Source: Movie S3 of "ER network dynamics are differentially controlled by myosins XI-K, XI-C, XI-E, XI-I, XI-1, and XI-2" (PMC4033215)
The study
The authors transiently express motor-less tail fragments of several class XI myosins, one at a time, in tobacco (Nicotiana tabacum) leaf epidermal cells, and test what each does to the endoplasmic reticulum (ER). The tails are intended as dominant-negative inhibitors.

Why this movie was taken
It is the XI-2 tail example, to be compared with cells expressing only the ER marker and with other tails. Green is GFP-HDEL, an ER marker, in the outermost cortical region of a pavement cell. The mRFP-tagged tail is co-expressed but not shown. Four panels, left to right: Original, Tubules, Cisternae, Punctae. All show the same ER field; in the last three, magenta marks elements of that class computed from the whole movie as persistent (present more than 23 s). Cisternae are areas above 0.3 µm², punctae below. The opening frame shows the magenta maps alone, without green. Confocal, 50 frames in 80 s (about 1.6 s apart); no clock printed. Scale bar 10 µm (opening frame).

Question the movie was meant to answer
How does the ER network move and change shape in a cell expressing the XI-2 tail, and which parts, if any, stay in place?

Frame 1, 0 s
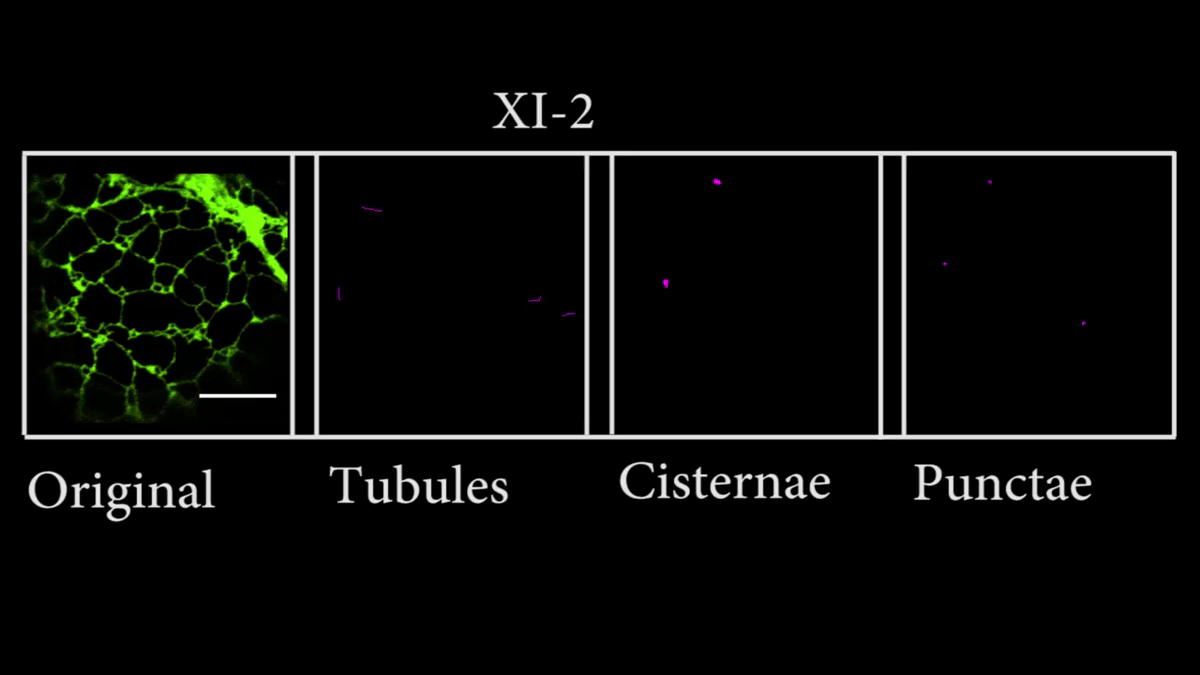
The cortical ER of this pavement cell is a continuous membrane system lying in the thin cytoplasm between plasma membrane and vacuole, with GFP-HDEL filling its lumen. Tubules joined at mostly three-way junctions enclose polygons, mostly about 3-6 µm across, with small cisternae or swellings at many junctions. A thick, bright ER-rich strand crosses one corner, probably following an actin bundle and a streaming route, though actin is not labelled.

In plant cells generally, myosin XI motors working on actin drive much of ER streaming and remodelling, while some sites stay static, probably through contacts with the plasma membrane (PMC5216105). The XI-2 tail lacks the motor, so it could block native myosins by occupying their cargo sites or pairing with them. If it strongly immobilised the ER, many elements should persist.

The network is open and mostly tubular here, so expressing the tail has not collapsed it into sheets. The persistency maps, which summarise the whole movie, mark only four short tubule segments, two cisternae and three punctae. That argues against a frozen network, but it does not say how far the rest moves: unmarked ER may be rebuilt, or may only slide by a tubule's width. One still cannot show motion, and judging any inhibition needs the marker-only cells.

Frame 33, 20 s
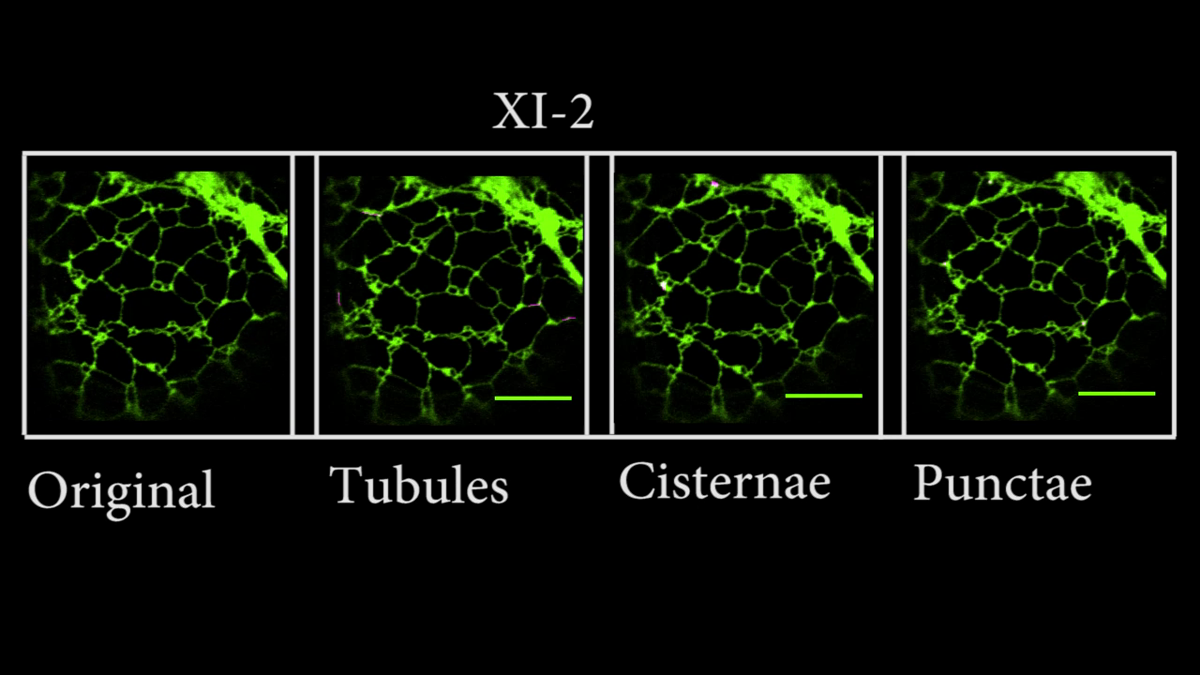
The cortical ER is still at its starting state, because the opening image has been held for these 20 s; nothing can be said yet about remodelling. Every polygon, junction and free end matches the opening view, and the thick strand has the same outline. Recorded cell time starts from here, about 1.6 s per new image, so one second on the labels stands for roughly 1.3 s in the cell.

With ER signal now under the maps, the network's architecture can be related to the persistent sites. Two persistent tubules run between junctions on the side nearest the strand's lower end; the two others lie on the opposite side. One persistent cisterna sits at a bright junction at the far end of the large central mesh, and the other lies beside the strand's upper end. One persistent punctum lies where a chain of small ER rings along the lower edge of that mesh meets a three-way junction. These could be anchored sites, probably at plasma-membrane contacts, but no contact marker is present.

A thin tubule already crosses the central mesh and divides it. Small closed rings sit at several junctions, and a short tubule ends freely inside one polygon. Such forms fit tubule growth, retraction and ring closure, but a held image cannot show which is happening.

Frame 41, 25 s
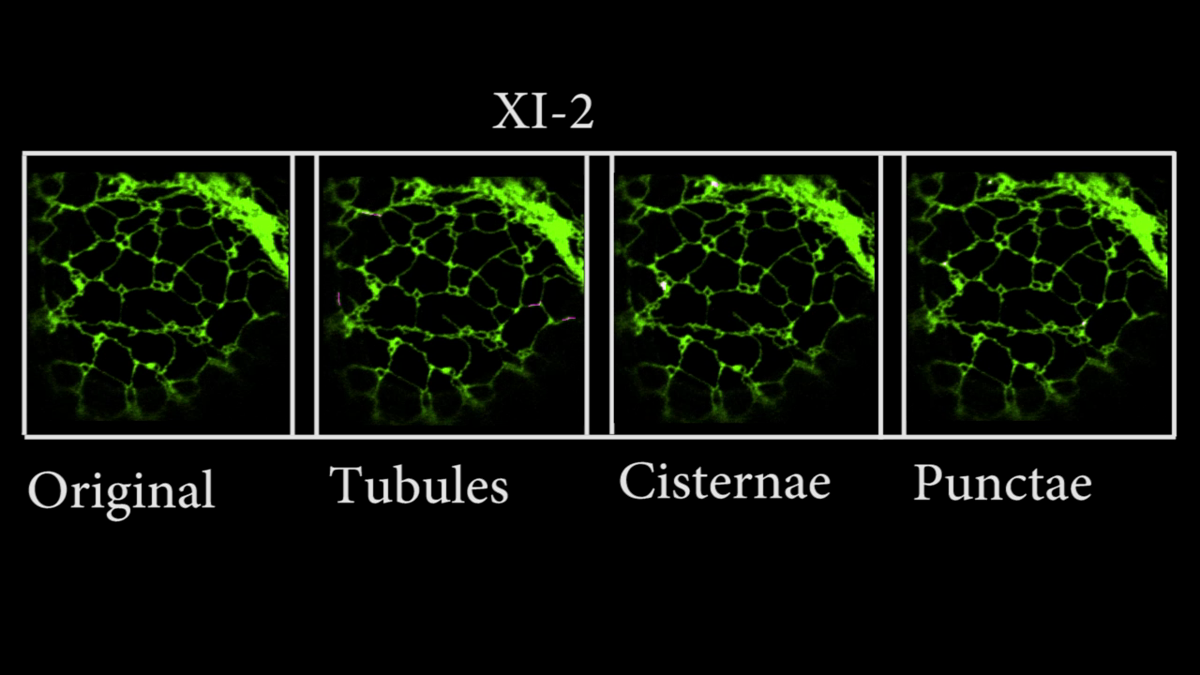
The ER now shows real movement at uneven speed: the strand and a junction-rich chain reorganise within seconds while many nearby polygons keep their shape. By 22 s the chain of small rings along the lower edge of the large central mesh has drawn into a straighter, continuous cable running from a condensing tubule cluster. By 25 s it is looser again, and a new tubule has grown from the chain into the mesh, reaching about 3.5 µm with a free tip within one 1.6 s recording interval, or about 2 µm/s. The tubule that already divided this mesh stays in place. Such fast extension fits pulling along actin by myosin not fully blocked by the tail; entry into focus from just below is a less likely alternative.

The strand's bright bulge shifts slightly toward the strand's lower end and spreads, suggesting some continued flow.

The two persistent tubules near the strand's lower end stay in place. The persistent cisterna site beside its upper end holds ER from the first recorded image and brightens as membrane gathers there, so a site can keep its position while its ER content changes.

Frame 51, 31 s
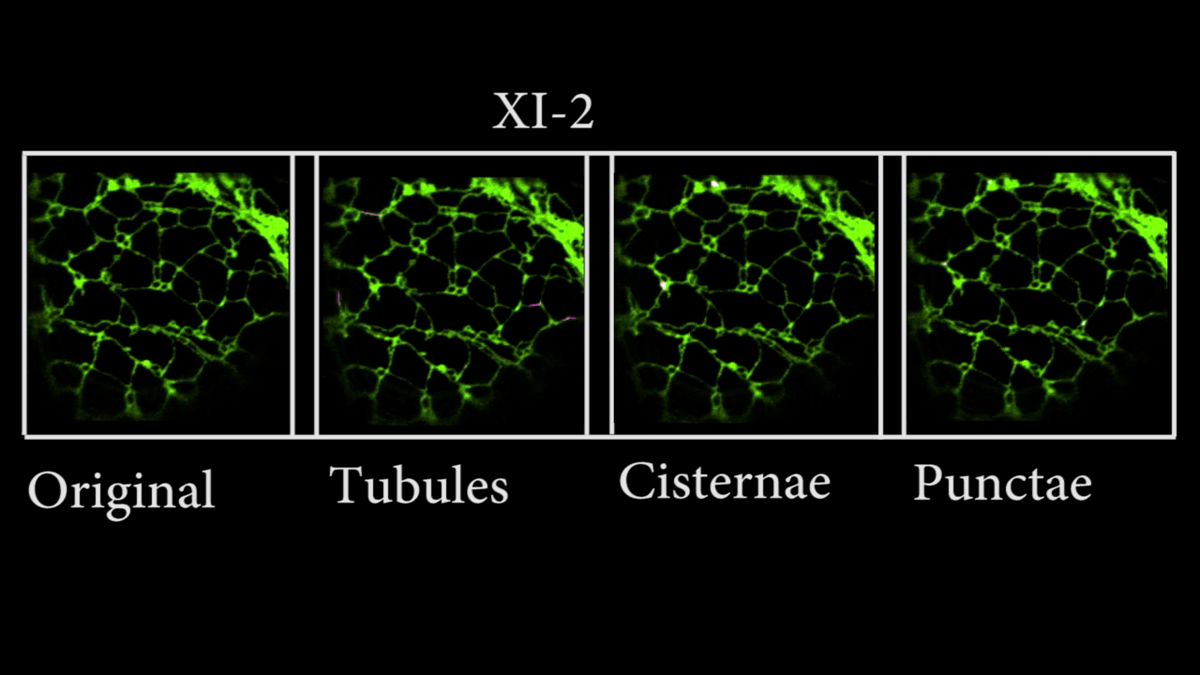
The ER is remodelling along linear tracks while the polygons between them largely hold, strengthening the case for continued flow in the thick strand. Up to about 28 s the strand remains dense; by 31 s its upper half has opened into gaps and separate tubules, with the remaining bright mass nearer its lower end. ER is probably being carried along actin by incompletely blocked myosins, although drag from streaming cytoplasm or a focus shift could contribute.

The free-ended tubule makes a new connection. It lengthens a further 1-2 µm by 26 s, and by 27 s forms an unbroken arc from the chain to a small swelling on the tubule that divides the central mesh, so its tip has probably fused there. This creates a small extra polygon, which shrinks at once: the arc's foot slides along the chain toward the dividing tubule at roughly 0.4 µm/s, as in the lateral sliding of junctions known from plant ER (PMC5216105).

The ringed chain also draws part of its cluster into nearly parallel tubules. Near the strand's upper end, an elongated ER cable shortens and bright membrane gathers around a persistent cisterna. That site, the other marked cisterna and the central ringed junction stay nearly fixed, consistent with anchoring amid mobile ER.

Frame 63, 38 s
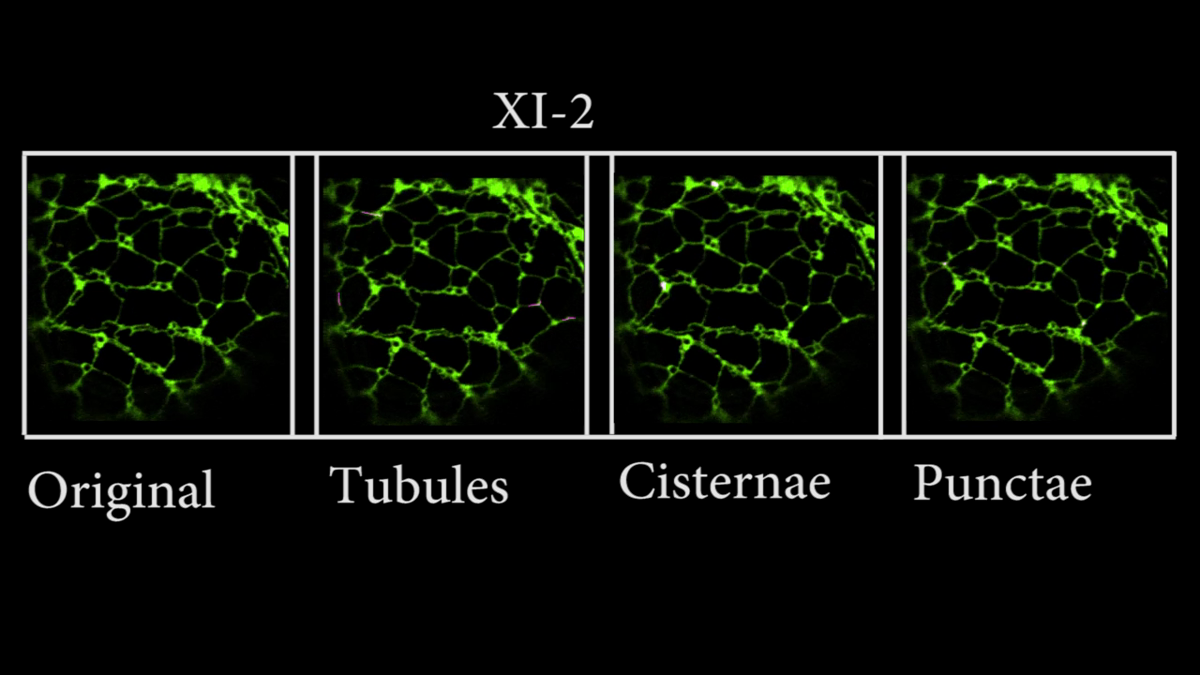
The ER keeps moving through the strand and along the linear chain, while the polygons around the central ringed junction change little. The strand's remaining bright mass thins from about 33 s, and by 38 s much of its lower half has opened into separate tubules and small meshes. Continued transport along actin probably carries membrane away, though some could have left the focal plane.

Below the central mesh, the nearly parallel tubules of the chain draw together and a dense cluster builds at that end from about 35 s, beside a persistent punctum. Membrane may be collecting where an anchored site resists sliding, but the anchor itself is not labelled.

The small polygon made by the newly fused tubule closes: its foot reaches the dividing tubule by about 33 s, and by 35 s the two have merged into one. The older dividing tubule stays, so the central mesh remains split in two. A new cross-link has therefore grown, fused and been zipped up within about 13 s of recorded time despite the XI-2 tail, while its neighbour lasted. Both persistent cisterna sites stay occupied.

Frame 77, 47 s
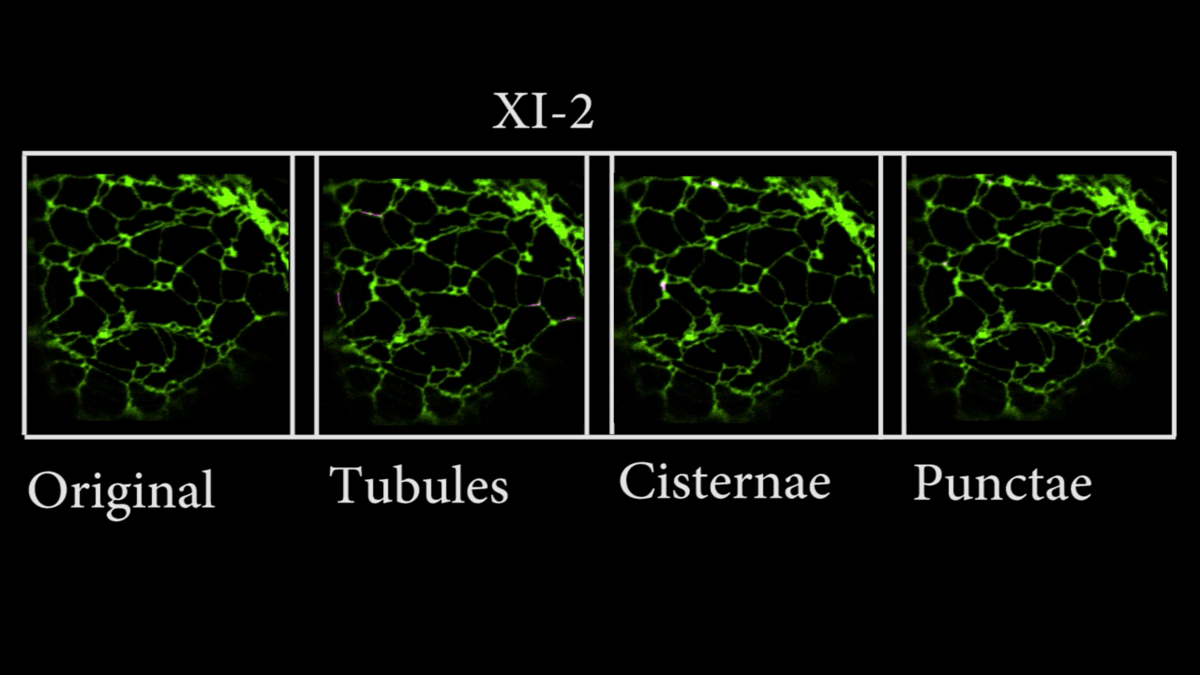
The cortical ER enters a more vigorous phase, in which large polygons are rebuilt as well as cross-links. The cluster at the end of the chain below the central mesh compacts until about 42 s, then loosens into small rings by 47 s, while membrane gathers toward the chain's opposite end. The persistent punctum remains there, so an anchor may have held membrane only briefly; a passing pile-up on an actin track is equally possible. The tubule dividing the central mesh lasts unchanged to about 42 s, then its foot is bent and drawn into this gathering membrane. Below the chain, junctions come apart, free-ended tubules appear from about 41 s, and tubules realign into long arcs.

From about 46 s the same happens between the upper ringed junction and the strand: a cross-link disappears, two polygons merge, and border tubules straighten into near-parallel lines, probably drawn along actin.

The strand refills only slightly, to about half its starting dense area, but between 46 and 47 s two dense masses in it both move about 1.5 µm toward its lower end, which supports transport at around 1 µm/s rather than simple depletion. Incompletely blocked myosins or streaming drag could drive this. The two persistent tubules, both cisterna sites and the central ringed junction stay near their positions, so stability is local.

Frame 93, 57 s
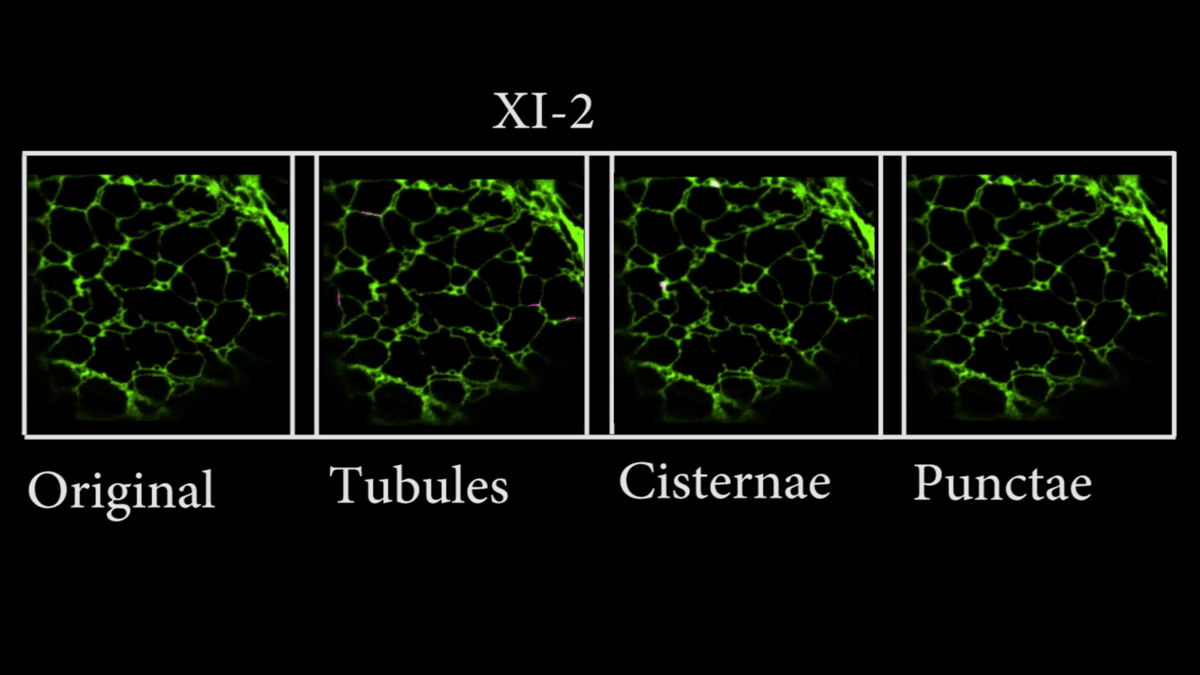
The cortical ER swings between stretched cables and open polygons, so linear alignment here is a brief state. The chain below the central mesh is pulled into a nearly straight line by 49-50 s, then slackens from 52 s into wavy, branched tubules with free ends. Meanwhile the arcs below it draw together into a thick cable at 52-54 s, which opens again, and by 57 s new smaller polygons occupy this area. Membrane is probably bundled along actin while pulled, then relaxes and fuses back into three-way junctions once tension drops, though a focus change could contribute near the cell margin.

The near-parallel tubules beside the strand thin out in the same way. In the strand, dense membrane shifts toward the lower end after 52 s, leaving separate tubules behind, which supports directed flow despite the XI-2 tail.

The two persistent tubules, both persistent cisterna sites and the central ringed junction hold position, so these probable anchors survive the rebuilding around them.

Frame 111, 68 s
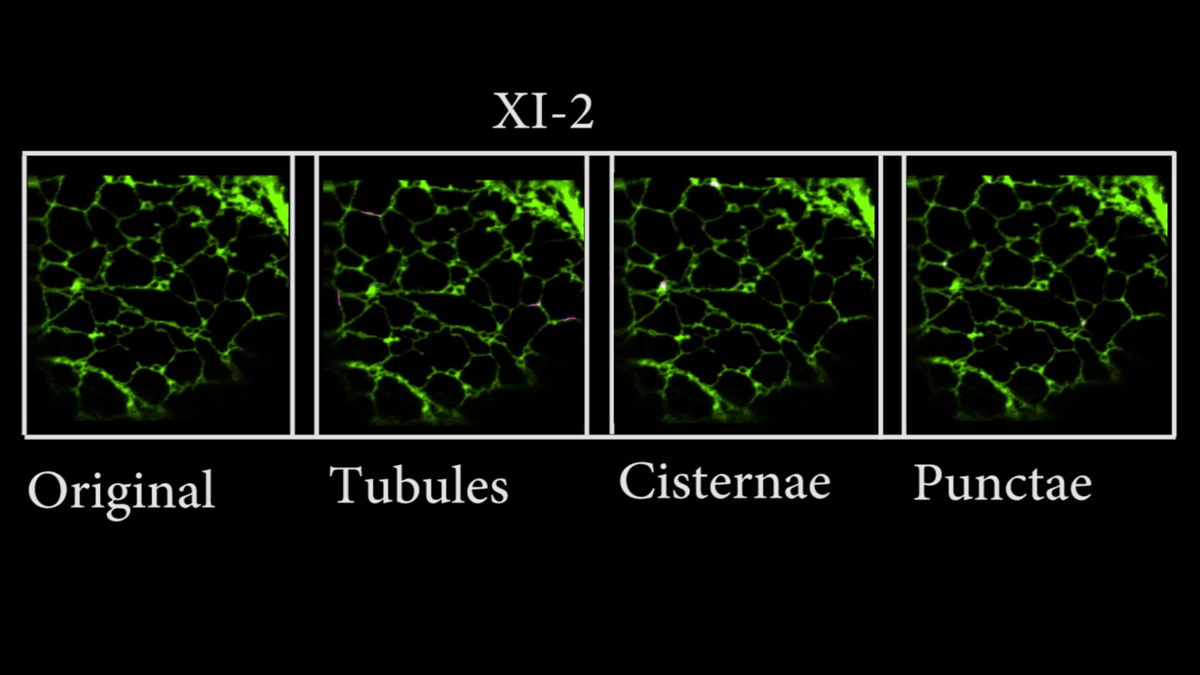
The cortical ER is pulled into line again, this time between sites that stay put. From about 61 s, tubules next to the persistent cisterna at the central mesh's far end from the strand lengthen and straighten. By 64 s a diagonal cable links that area to the chain near the persistent punctum, and by 68 s a second, nearly straight tubule joins the cisterna to the central ringed junction, leaving the mesh as a narrow wedge. Near the cell margin, tubules also bundle into a thick cable by 67-68 s. Pull along actin between anchored points would stretch ER this way, although the anchors and actin are inferred. The cluster beside the punctum thins as the chain extends, yet the punctum stays occupied, so its position does not depend on that passing membrane.

The strand opens into separate tubules at 61-63 s. Dense membrane then returns by 64-68 s, mostly along the strand's outer side, while its inner side stays a loose set of tubules, so the main route seems to have shifted sideways. Supply is therefore pulsed. This return is too fast to follow between images, so its direction is unknown, and focus changes may add to it.

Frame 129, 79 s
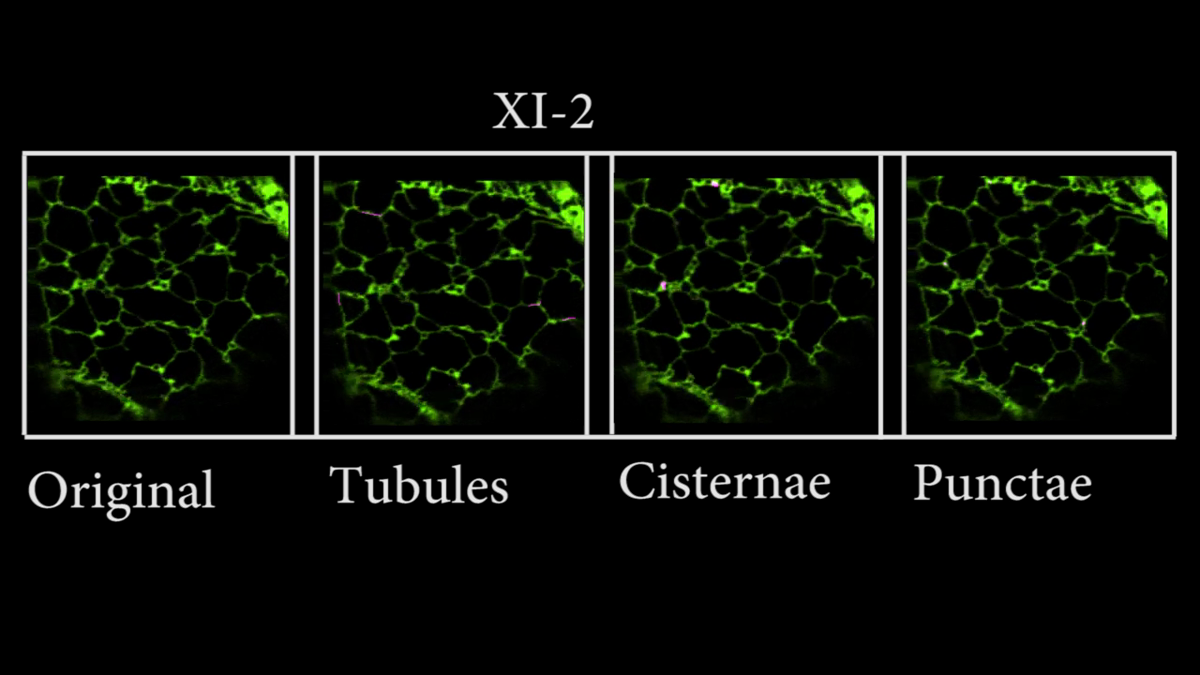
The stretched cortical ER slackens back into polygons. Next to the persistent cisterna at the central mesh's far end, the diagonal cable breaks up from about 70 s into short, kinked tubules, and by 79 s curved tubules there enclose a smaller mesh, as expected if tension falls and new three-way junctions form. At the chain's other end only a small, compact junction re-forms beside the persistent punctum at 74-76 s, with little of the membrane that once piled up there. The mark stays occupied without that load, which fits a lasting site, while the earlier cluster was more likely a passing pile-up.

Both persistent cisternae lose ER: the one at the mesh's far end carries about 30% less from 70 s, and the one beside the strand's upper end dims similarly from about 77 s, as membrane gathers just next to it. Their position persists better than their membrane content. A free-ended tubule grows into a polygon close by at 78-79 s.

The strand forms a dense, looped bulge at 72-74 s, then its upper half opens into roughly parallel tubules, probably aligned along actin. The thick cable at the cell margin also loosens, although blurring there suggests it is partly leaving focus.

The XI-2 tail therefore leaves the ER mobile around a few fixed sites; partial inhibition can't be excluded from this cell alone.

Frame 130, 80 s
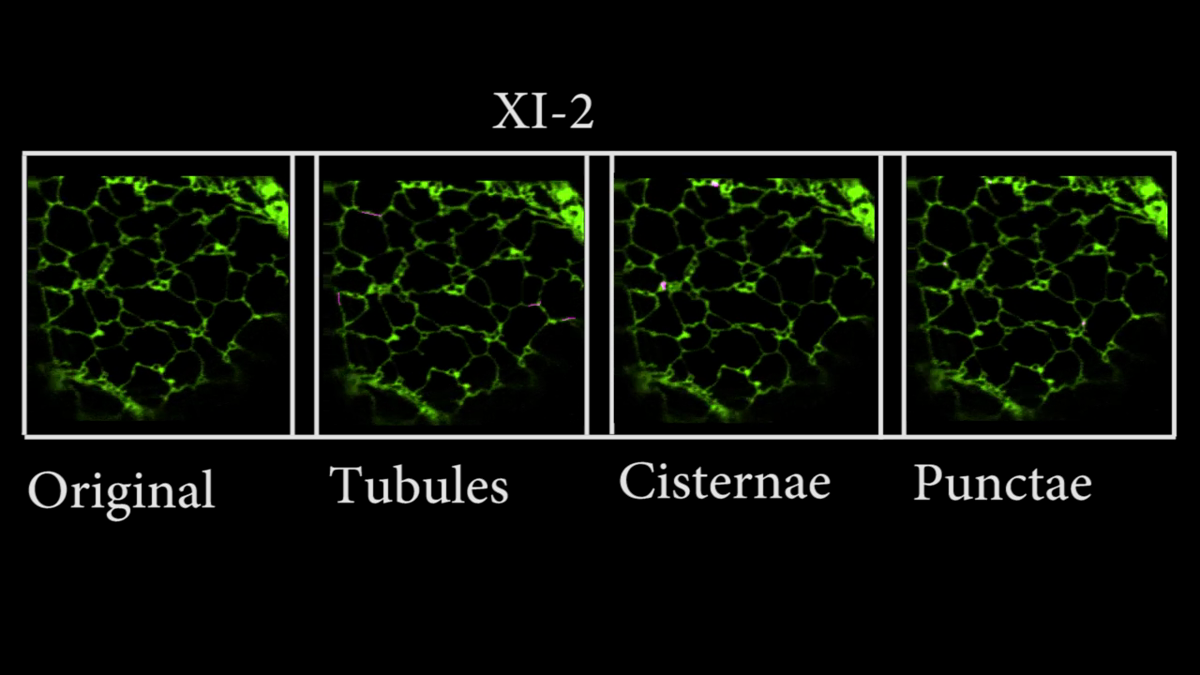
The cortical ER does not visibly change in this last second. Every polygon, ringed junction and free-ended tubule keeps its shape, and even the strand, the most changeable part of this network, looks the same. ER that was moving within seconds would be unlikely to stop everywhere at once, so this is more probably a repeated final image than a real arrest by the XI-2 tail.

The cell therefore ends with an open, mostly tubular network, still joined by three-way junctions and with dense membrane in the strand, after repeated rounds of stretching and relaxing. One caution on my earlier notes: the persistent sites were computed from this same movie, so their holding position is not independent evidence of anchoring. That would need a plasma-membrane contact marker, and judging how far the tail slows the ER still needs the marker-only cells.

